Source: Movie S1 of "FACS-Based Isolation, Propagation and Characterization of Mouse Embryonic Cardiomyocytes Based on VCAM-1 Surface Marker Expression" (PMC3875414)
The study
The authors dissociate hearts from wild-type mouse embryos (mostly E10.5-E11.5), stain the live cells with antibodies and use FACS to collect those positive for VCAM-1 and negative for PECAM-1, aiming to obtain cardiomyocytes. They then test the identity, viability and function of the sorted cells.

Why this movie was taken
It belongs to the culture tests of the sorted cells. These cells were seeded on a layer of irradiated embryonic cardiac fibroblasts (taken at E17.5-E19.5) and kept in culture; the text speaks of several days, but the exact day of this movie is not given. It is a single-panel, unlabelled transmitted-light view that looks like phase contrast, with no fluorescent marker or colour code. Both sorted cells and fibroblasts may be in view, and no label tells them apart. 181 frames, 320 by 240 pixels; frame interval and scale are not stated.

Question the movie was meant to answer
How are the seeded cells arranged on the fibroblasts, do any of them move, and if so, where and how is the movement of different cells related in time?

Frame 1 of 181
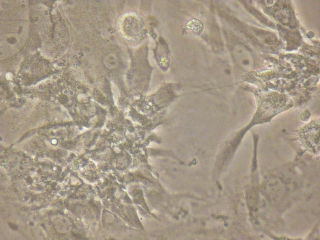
This is a co-culture of VCAM-1-positive, PECAM-1-negative cells from embryonic mouse hearts on irradiated cardiac fibroblasts, which can no longer divide but still provide matrix, anchorage and secreted factors. If the sorted cells are cardiomyocytes, they should contract without external pacing. In other work, embryonic cardiomyocytes depolarise spontaneously, and the resulting calcium rise drives actin-myosin shortening. Cadherin junctions pass force between neighbours, and gap junctions pass current, so coupled cells beat together. The movie can therefore test whether cells contract, and whether separate groups share a rhythm.

The cells have already attached and gathered unevenly. One large, crowded, granular aggregate has tapered cells radiating from its margin, and a smaller dense group lies across a thinly covered gap, with an elongated cell reaching out from it. Fine processes seem to span part of this gap, but whether they join the groups physically or electrically is unknown. The broad, thin cells around them, with pale nuclei and distinct nucleoli, are probably feeder fibroblasts, and the piled-up cells probably include the sorted population, though shape alone cannot prove either. A few rounded, refractile cells are weakly attached, perhaps dying. A single frame cannot show beating, so contractile state and timing remain open.

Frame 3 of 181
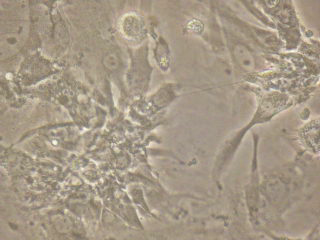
The smaller dense group has probably begun to contract, because its cells converge within a frame. The elongated cell's body and a small round body beside it move toward the group's core, while the dark upper cell narrows and the small round body on its outer side is drawn inward. A nearby spread cell, identifiable by its nucleus and nucleolus, is pulled toward the group about as far as the group's own core moves, so it is probably tethered to the contracting cells through adhesions or matrix. Such fast, opposed movements fit actomyosin shortening better than crawling, which usually takes minutes, or drift, which would carry everything the same way. The shape change has not yet reversed, so this is not proof of a beat.

The processes spanning the gap now look like one straighter, sharper line, perhaps pulled taut and so transmitting force, although a slight change in sharpness could contribute. The elongated cell keeps its far tip fixed, consistent with firm anchorage. The large aggregate shows subtler internal changes, too small to tell whether it contracts with the smaller group or is pulled passively.

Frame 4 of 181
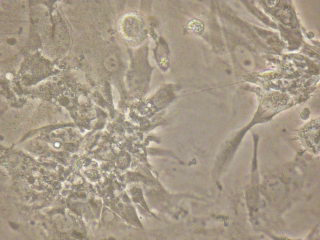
The large aggregate now contracts itself, slightly after the smaller group. Its cells converge on its interior: a refractile granule and nearby bodies on the side away from the gap are carried inward, cells along the upper border shift down, and cells at the gap side move in from the opposite direction. A spread cell beside the aggregate is dragged toward it, its nucleus moving a little under half as far as the granule, so the feeder layer appears mechanically attached.

Passive pulling across the gap, left open earlier, now looks less likely, because the cell at the bridge's near end moves back toward its own aggregate. Movement toward two separate centres also argues against drift. Actomyosin shortening after calcium release is the likely cause.

The smaller group does not move as one unit. Its core and the elongated cell shorten further, but the dark upper cell and its outer round body have already turned back, probably dragged by the stronger pull of their neighbours. The upper cells may therefore have fired first. The apparent lag between groups could reflect slow conduction through intervening cells or independent pacemakers, and one sequence cannot distinguish these.

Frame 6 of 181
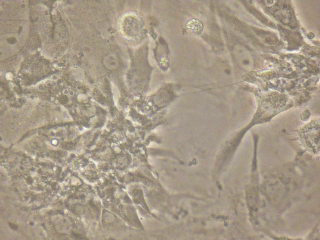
Both groups have now nearly finished relaxing, which makes rhythmic contraction a better explanation than crawling or steady retraction. In the large aggregate, the refractile granule reverses its earlier inward path, part of the way in one frame and almost completely by the next, while cells along the upper border shift back up. Spread-cell nuclei that had been pulled along spring back too, so the attachment behaves elastically.

The smaller group relaxes in the order it contracted. Its elongated cell is mostly back while the granule is still well inward, and small bodies at its outer margin ease outward. The dark upper cell is the exception: it is still displaced the other way one frame earlier and settles last, as expected if its neighbours had pulled it. The elongated cell's far tip stays fixed, and the bridging processes begin to slacken, consistent with released tension.

Calcium is probably being pumped back into stores and out of the cells, letting cross-bridges detach while stretched matrix and neighbours restore shape. One cycle cannot show whether the groups are electrically coupled.

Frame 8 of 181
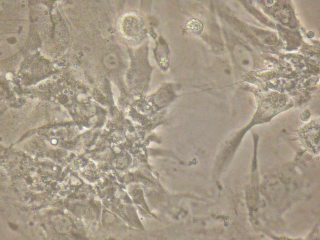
Both groups now seem to be resting between contractions, with most of the relaxation already finished. In the smaller group, the elongated cell keeps its broadened body and anchored far tip, and the round bodies at the outer margin hold their positions. Only faint changes in brightness remain among the crowded cells, too small to count as a new beat. In the large aggregate, the refractile granule moves barely at all after its earlier outward return, and the tapered margin cells keep their shape.

A quick shape change followed by a pause fits a twitch better than sustained contraction. If these are cardiomyocytes, their cytosolic calcium is probably low now, and pacemaking cells may be drifting toward threshold through inward currents such as HCN and sodium-calcium exchange, as in other embryonic heart cells. Both groups are quiet together, but a shared pause does not establish coupling. The order in which they start the next contraction will be more informative.

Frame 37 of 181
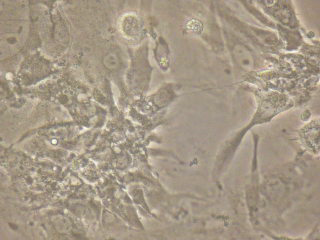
Both groups are beating repeatedly and together, but not at a perfectly even pace. Four more beats have followed the first. The second came about six frames later, then both groups stayed quiet for almost ten frames before resuming at intervals of roughly six to seven. A pause shared by both groups is hard to explain with two independent pacemakers and points toward coupling or a common driver.

In the latest beat, the large aggregate's granule moves inward mostly within one frame, peaks in the next, is mostly back one frame later and then rests. The smaller group's lead is not seen as a separate frame here: both groups are at rest, then both have moved. But the smaller group is nearer its peak in that frame and relaxes first, and in the preceding beats it moves clearly while the granule is almost at rest. The lead is therefore real but shorter than one frame.

The resting arrangement matches the earlier pause, with no visible migration or lasting retraction. Spread-cell nuclei beside each group are tugged toward it and return, so anchors and junctions are probably storing and returning strain elastically. Calcium release and reuptake probably drive each twitch, supporting a cardiomyocyte identity for the contracting cells.

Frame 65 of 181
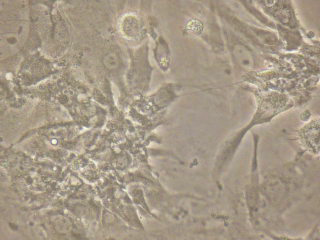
The two groups are keeping their timing relation through nine beats, although the interval between beats varies from about six to almost ten frames. They lengthen and shorten their intervals together, and the smaller group stays ahead by about a third of a frame, roughly 5% of a cycle. Independent pacemakers would not vary in step, so coupling, or a common driver reaching the smaller group first, is now much more likely.

In the latest beat both groups start between the same two frames. The smaller group is then nearly at its peak while the granule is part of the way in; the granule peaks in the next frame, is mostly back one frame later and then rests. The smaller group's elongated cell has already relaxed by that time.

Current may pass through the bridge or through intervening feeder cells. In other cultures, fibroblasts connect cardiomyocytes electrically and delay activation more than direct contact does, though such links sometimes lose synchrony (PMC3123623). Pulling through the bridge or shared matrix could also entrain the groups.

The resting layout matches the earlier rest, including the elongated cell's anchored tip. The twitches remain elastic, with no visible fatigue, detachment or remodelling.

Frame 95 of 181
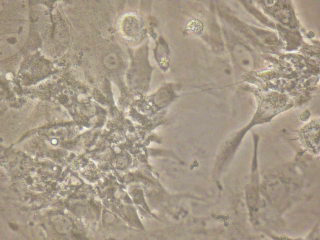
The two groups have kept the same order of activation through thirteen beats, which strengthens the case for coupling over independent pacemakers. In the latest beat, the frame before the main contraction catches its earliest step: the smaller group's dark upper cell and outer round body shift, while its core and the elongated cell have barely started and the large aggregate's granule is at rest. By the next frame both groups are contracted. The granule holds inward for one more frame, is mostly back in the following one, and then rests. The brief plateau may reflect where sampling falls in the beat rather than a longer contraction.

Activation therefore probably spreads through the smaller group from its upper cells to its core and elongated cell, and reaches the large aggregate last. The pacemaker could be among those upper cells or beyond the field.

Between beats, the tissue returns to nearly the same layout as before: paired bridging strands, an elongated cell with its tip anchored, and an unchanged aggregate margin. Spread cells near each group are towed inward and released, so they probably follow passively. Whether current or mechanical pull links the groups remains unresolved; a mechanical link alone synchronised pairs of beating spheroids elsewhere (PMC8313529).

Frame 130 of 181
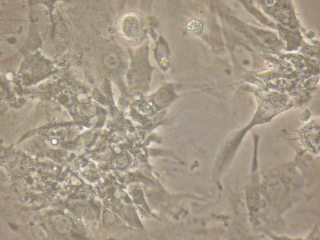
The two groups are still beating in the same order after eighteen beats, and the culture returns to nearly the same resting state each time. In the latest beat the smaller group's upper cells begin to shift while the large aggregate's granule is still at rest. The granule then moves inward within one frame, holds for another, is mostly back by the next, and settles.

Displacement takes up only about three frames of a cycle averaging seven, leaving a longer rest. That pause probably gives calcium stores time to refill and membrane channels time to recover before the next excitation, as in other embryonic heart cells. The rest is the part that varies: intervals since the previous frame ranged from about six to almost nine frames, while the twitch itself kept its shape. The variability therefore probably lies in pacemaking rather than in contraction.

Both groups shared every long and short interval, and the smaller stayed about a third of a frame ahead. This favours coupling, but a similar delay could arise from current or mechanical pull. Blocking gap junctions or cutting the bridge would help separate these. Unchanged anchors and margins give no sign of cumulative retraction or detachment.

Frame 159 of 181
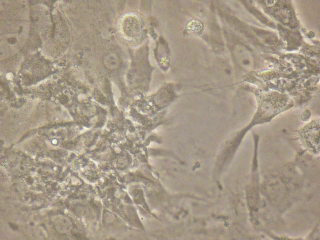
The large aggregate and the smaller group are still beating together, with no lasting change in arrangement since the previous frame. In the latest beat, the aggregate's granule jumps inward within one frame, advances slightly more in the next, then is mostly back one frame later and at rest after that. No separate frame shows the smaller group moving first in this beat, but it is closer to its peak when the granule first moves and it relaxes sooner. Two beats earlier, its shift does precede the granule's. The lead has therefore not changed; it is shorter than the frame interval, so only some beats display it directly.

The repeatable stroke suggests that ATP supply, calcium cycling and adhesions are keeping pace with demand. Spread-cell nuclei beside each group still move toward it and back with every beat, so the feeder layer probably bears part of the load. This supports viable, contractile cardiomyocytes but does not prove that every beating cell came from the sort: a few cardiomyocytes carried over with the cardiac feeder cells could also beat, since irradiation blocks division rather than contraction. A feeder-only culture or labelled sorted cells would settle that.

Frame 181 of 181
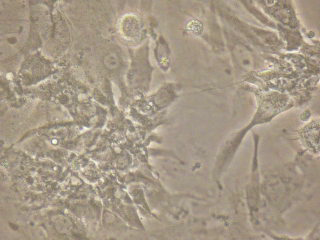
The culture ends as it began, with two groups of cells twitching and relaxing in a fixed order, and the current frame catches both at rest. In the last beat, the smaller group is about halfway through its contraction and the bridging processes straighten while the large aggregate's granule has barely moved. The granule is then pulled inward within one frame, holds for another, is mostly back one frame later and rests for the remaining three.

Stroke, order and resting layout match the previous beats, so calcium cycling and adhesions probably remain stable. No cell visibly migrates, and the spread cells near each group are tugged and released without being left displaced.

The smaller group led the aggregate by about a third of a frame, near 5% of a cycle, in all 25 beats, and both groups shared every change in interval. Coupling, with activation reaching the smaller group first, is the best explanation, though a common pacemaker beyond the field could drive both. The link could be current through the bridge or feeder cells, or mechanical pull. Spontaneous, coordinated contraction supports viable, functional cardiomyocytes, but without labels the movie cannot show which beating cells were sorted.

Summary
Cells in two groups, probably cardiomyocytes, contract spontaneously on a feeder layer that is tugged along with them. The smaller group is shortening at frame 3 and the large aggregate at frame 4. Both are nearly relaxed by frame 6 and resting by frame 8. Calcium-triggered actomyosin shortening probably drives each twitch; calcium reuptake then permits relaxation, while anchors and neighbours restore length.

Both groups make 25 brief contractions through frame 181, one for one. Intervals average about seven frames and mostly range from six to nine, with one pause of almost ten after the second beat, between roughly frames 11 and 19. Stroke size and resting position stay nearly constant, so contraction is elastic, with no sign of fatigue or detachment. Without a frame interval, I cannot give a beating rate.

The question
The movie answers most of this. Cells form a large, crowded aggregate and a smaller group across a thinly covered gap (frame 1). Both contract in place. Spread-cell nuclei beside each group are pulled toward it and released every beat, by a little under half the travel of the aggregate's granule, probably passively. The elongated cell's far tip stays fixed.

The groups are coordinated. The smaller leads by about a third of a frame, near 5% of a cycle, in every beat. This is seen directly only when a frame falls between the two onsets, as at frames 3, 9 and 175; in beats such as those at frames 33, 60 and 155, both start within the same frame gap, but the smaller group is further along and relaxes first. Within the smaller group, the dark upper cell and its outer round body move first and are then dragged back as the core contracts. Because intervals vary together in both groups, coupling or a common driver is very likely; its route and the origin of the beating cells remain unresolved.

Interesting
1. Both groups share the early pause and all later changes in interval, while their lag stays constant. This could mean one variable pacemaker, perhaps among the smaller group's upper cells or beyond the field. I am confident about the shared timing, but not its source. Voltage or calcium imaging of a wider field, with HCN or sodium-calcium exchange inhibition, could test this.

2. Fine processes cross the gap, and their two ends are pulled apart in each beat, starting from the smaller group's end. They might carry force or current; I am moderately sure that they straighten, unsure of the function. Feeder cells are another possible path, since fibroblasts can relay activation with a delay (PMC3123623) and a mechanical link alone can synchronise beating spheroids (PMC8313529). Cutting the processes, blocking gap junctions separately, and staining for connexin-43 and N-cadherin would help.

3. A small clustered body near a process tip changes shape and creeps away between frames 1 and 181, by somewhat less than one stroke of the aggregate's granule, although the cells stay in place. It may be debris moved by beating or by a cell surface. The displacement is fairly clear, its cause uncertain. Membrane labelling and reversible myosin inhibition could distinguish these.

